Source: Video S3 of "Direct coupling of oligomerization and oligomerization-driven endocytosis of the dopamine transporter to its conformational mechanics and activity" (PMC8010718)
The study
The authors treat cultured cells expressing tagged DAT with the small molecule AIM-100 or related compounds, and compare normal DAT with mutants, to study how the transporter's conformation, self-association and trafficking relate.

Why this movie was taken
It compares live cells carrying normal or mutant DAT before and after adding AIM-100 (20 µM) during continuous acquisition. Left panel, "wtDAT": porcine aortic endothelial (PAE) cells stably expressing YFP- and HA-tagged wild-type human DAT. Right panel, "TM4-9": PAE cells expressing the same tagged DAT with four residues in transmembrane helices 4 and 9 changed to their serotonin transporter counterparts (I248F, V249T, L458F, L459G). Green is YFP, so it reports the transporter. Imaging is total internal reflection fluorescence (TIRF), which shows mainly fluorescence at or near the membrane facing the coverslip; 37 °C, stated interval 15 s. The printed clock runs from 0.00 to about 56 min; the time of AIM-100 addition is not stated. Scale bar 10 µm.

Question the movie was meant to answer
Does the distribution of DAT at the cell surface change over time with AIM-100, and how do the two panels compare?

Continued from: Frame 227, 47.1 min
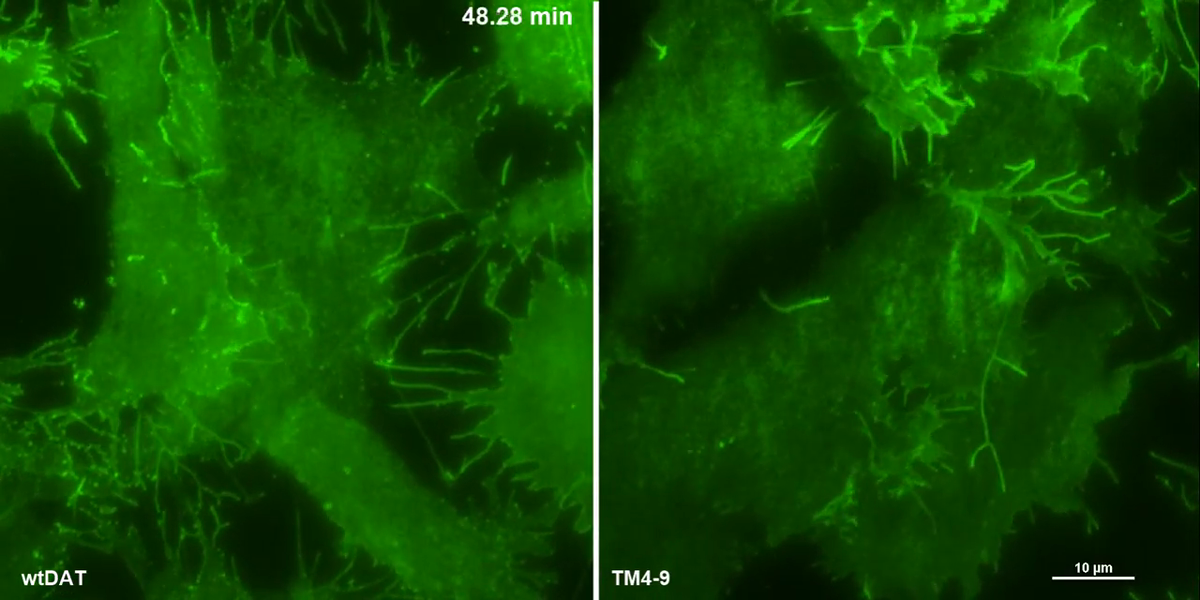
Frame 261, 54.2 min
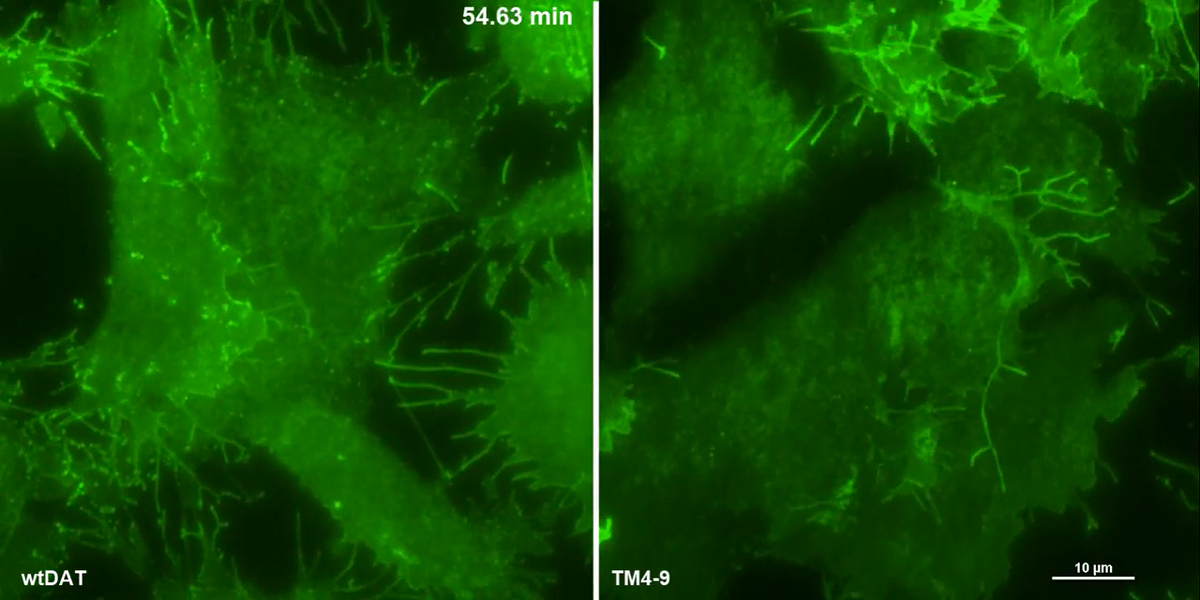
Wild-type DAT has settled into its spotted pattern: the number of compact spots, about double that before 24 min, has levelled off since about 47-48 min. Spots mark the upper cell's margin, the inner fringe and the elongated lower cell, and fine grain still increases slightly on the upper cell's flat membrane. Clustering or early endocytosis under AIM-100 could produce this, and process breakdown contributes. Substantial diffuse signal shows that much DAT remains dispersed near the membrane.

TM4-9 DAT still forms no comparable spread of bright, discrete puncta, now with the mutant cells back in focus. Its lower cell does develop a broad, faint mottle, so the mutant membrane is not perfectly uniform. The central cell's streaks strengthen around 50-51 min, then break into mottle, leaving a short patch; their scaffold or membrane folds are therefore dynamic. The compact cell's fan and basal patch collapse into a narrow curved band, consistent with contraction drawing in a folded lamella, and its branched processes stay smooth rather than breaking into beads.

The long arc's stub shrinks to a speck by 51.4 min and is gone by about 53.3 min. The neighbour's long filopodia shorten after 49.41 min, before new spikes form, and another ruffled edge enters beside the lower cells, so protrusive activity persists in the mutant-expressing cells.

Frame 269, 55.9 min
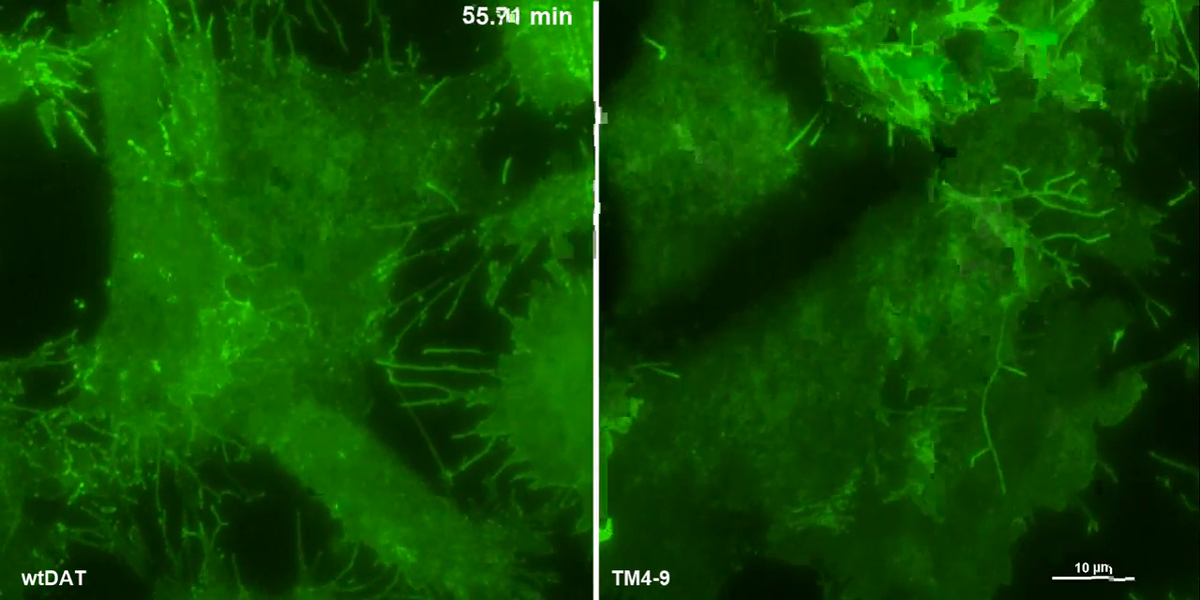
Neither population shows a new DAT response in the last minute. Through 55.70 min, wild-type DAT keeps its compact spots and beaded processes over a largely diffuse membrane pool. Its total signal near the coverslip is only about 3% below that at 6.3 min, so most DAT has not left the zone TIRF sees. The apparent breakup of mutant membrane in the final frame is image corruption, not biology.

In the TM4-9 cells, the compact cell's curved band and branched processes hold their shape, so its contraction has paused. The short patch under the central cell fades by 55.16 min while faint streaks remain nearby, again fitting shifting membrane-coverslip contact. A neighbour's thin filopodium reaches toward the band's tip and appears to meet a small process there until 55.43 min, but a gap shows by 55.70 min, suggesting brief probing at most.

Overall, wild-type DAT roughly doubles its compact spots between about 24 and 47 min, while bright spots in TM4-9 end about as numerous as they began. That would suit mutations that weaken AIM-100-induced oligomerisation or endocytosis, but the unknown addition time, the mutant's blur and pause, and process fragmentation leave the cause tentative.

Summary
DAT is a sodium-coupled dopamine carrier that self-associates and moves between the plasma membrane and endosomes. Here it also marks the host cells' curved edges and thin processes. At 0.00 min both forms are at the surface, mostly diffuse and strong in filopodia and ruffles. Wild-type cells lose a broad lamella by about 5 min, across pauses in the recording, leaving branched, DAT-rich processes. From about 24 min wild-type DAT becomes less even: compact spots rise until about 47 min, to roughly twice their earlier number, then level off. They appear on margins, fringe, processes and, later, flat membrane, over a large diffuse pool whose total signal falls only about 3% from 6.3 min. A strand lying on one cell turns from smooth to beaded before its tether snaps at about 39.6 min and its pieces separate. TM4-9 cells also remodel throughout. Mottle and parallel streaks form, fade and re-form under the central cell from about 12 min, and the compact cell's fan contracts. They blur from about 27 min and are refocused at 41.85 min, apparently after a pause of a few minutes. Afterwards fine grain is visible and the lower cell becomes mottled, but bright spots are about as numerous as at the start.

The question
Partly. Wild-type DAT shifts gradually from even signal to beads and spots; compare 17.48 and 24.61 min with 37.38, 48.28 and 55.70 min. TM4-9 DAT becomes grainy and streaked without a lasting rise in discrete spots, and its main processes stay smoother. In earlier work on these cells, AIM-100 raised DAT spots at the membrane to a maximum in about 10-20 min, before accumulation in endosomes (PMC5896956), and a commentary on this study reports that TM4-9 strongly reduces oligomerisation and endocytosis by AIM-100-like compounds (PMC8100069). The movie fits that but cannot establish the cause: addition time is unmarked and no vehicle control is shown. The printed clock seems to follow only the wild-type recording, so equal times in the two panels need not mean equal drug exposure. Mutant cells between about 27 and 41.6 min are too blurred to compare. TIRF cannot separate oligomers, submembrane endosomes and membrane fragments here. Only a few cells are visible, and the last frame is corrupted.

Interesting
1. Wild-type processes bead while the main TM4-9 processes stay mostly smooth. The curved strand beads (by 37.38 min) before it breaks, so beads are not simply debris. DAT could cluster within the tube, as reported for AIM-100 in filopodia (PMC5896956); alternatively, the tube could pearl as it thins. I am fairly sure of the difference, unsure of its cause. Co-imaging a membrane dye or inert membrane protein would show whether DAT concentrates beyond local membrane area.

2. Parallel streaks recur under the central TM4-9 cell (about 12-22, 44-51 min). Stress fibres or folds may set membrane-coverslip distance. I am confident they recur, unsure what they are. Labelled actin and paxillin, with interference reflection imaging, would test this.

3. Broad lamellae give way to branched processes: early in wild type, later in the compact TM4-9 cell. Spontaneous contraction is possible; so is a DAT-independent drug effect, since AIM-100 inhibits the kinase ACK1. Its effect on DAT endocytosis does not need ACK1 (PMC5896956), but cell shape might. The change is clear, the drug link weak. Vehicle, DAT-negative cells and ACK1 knockdown, with a marked addition time, would separate these.

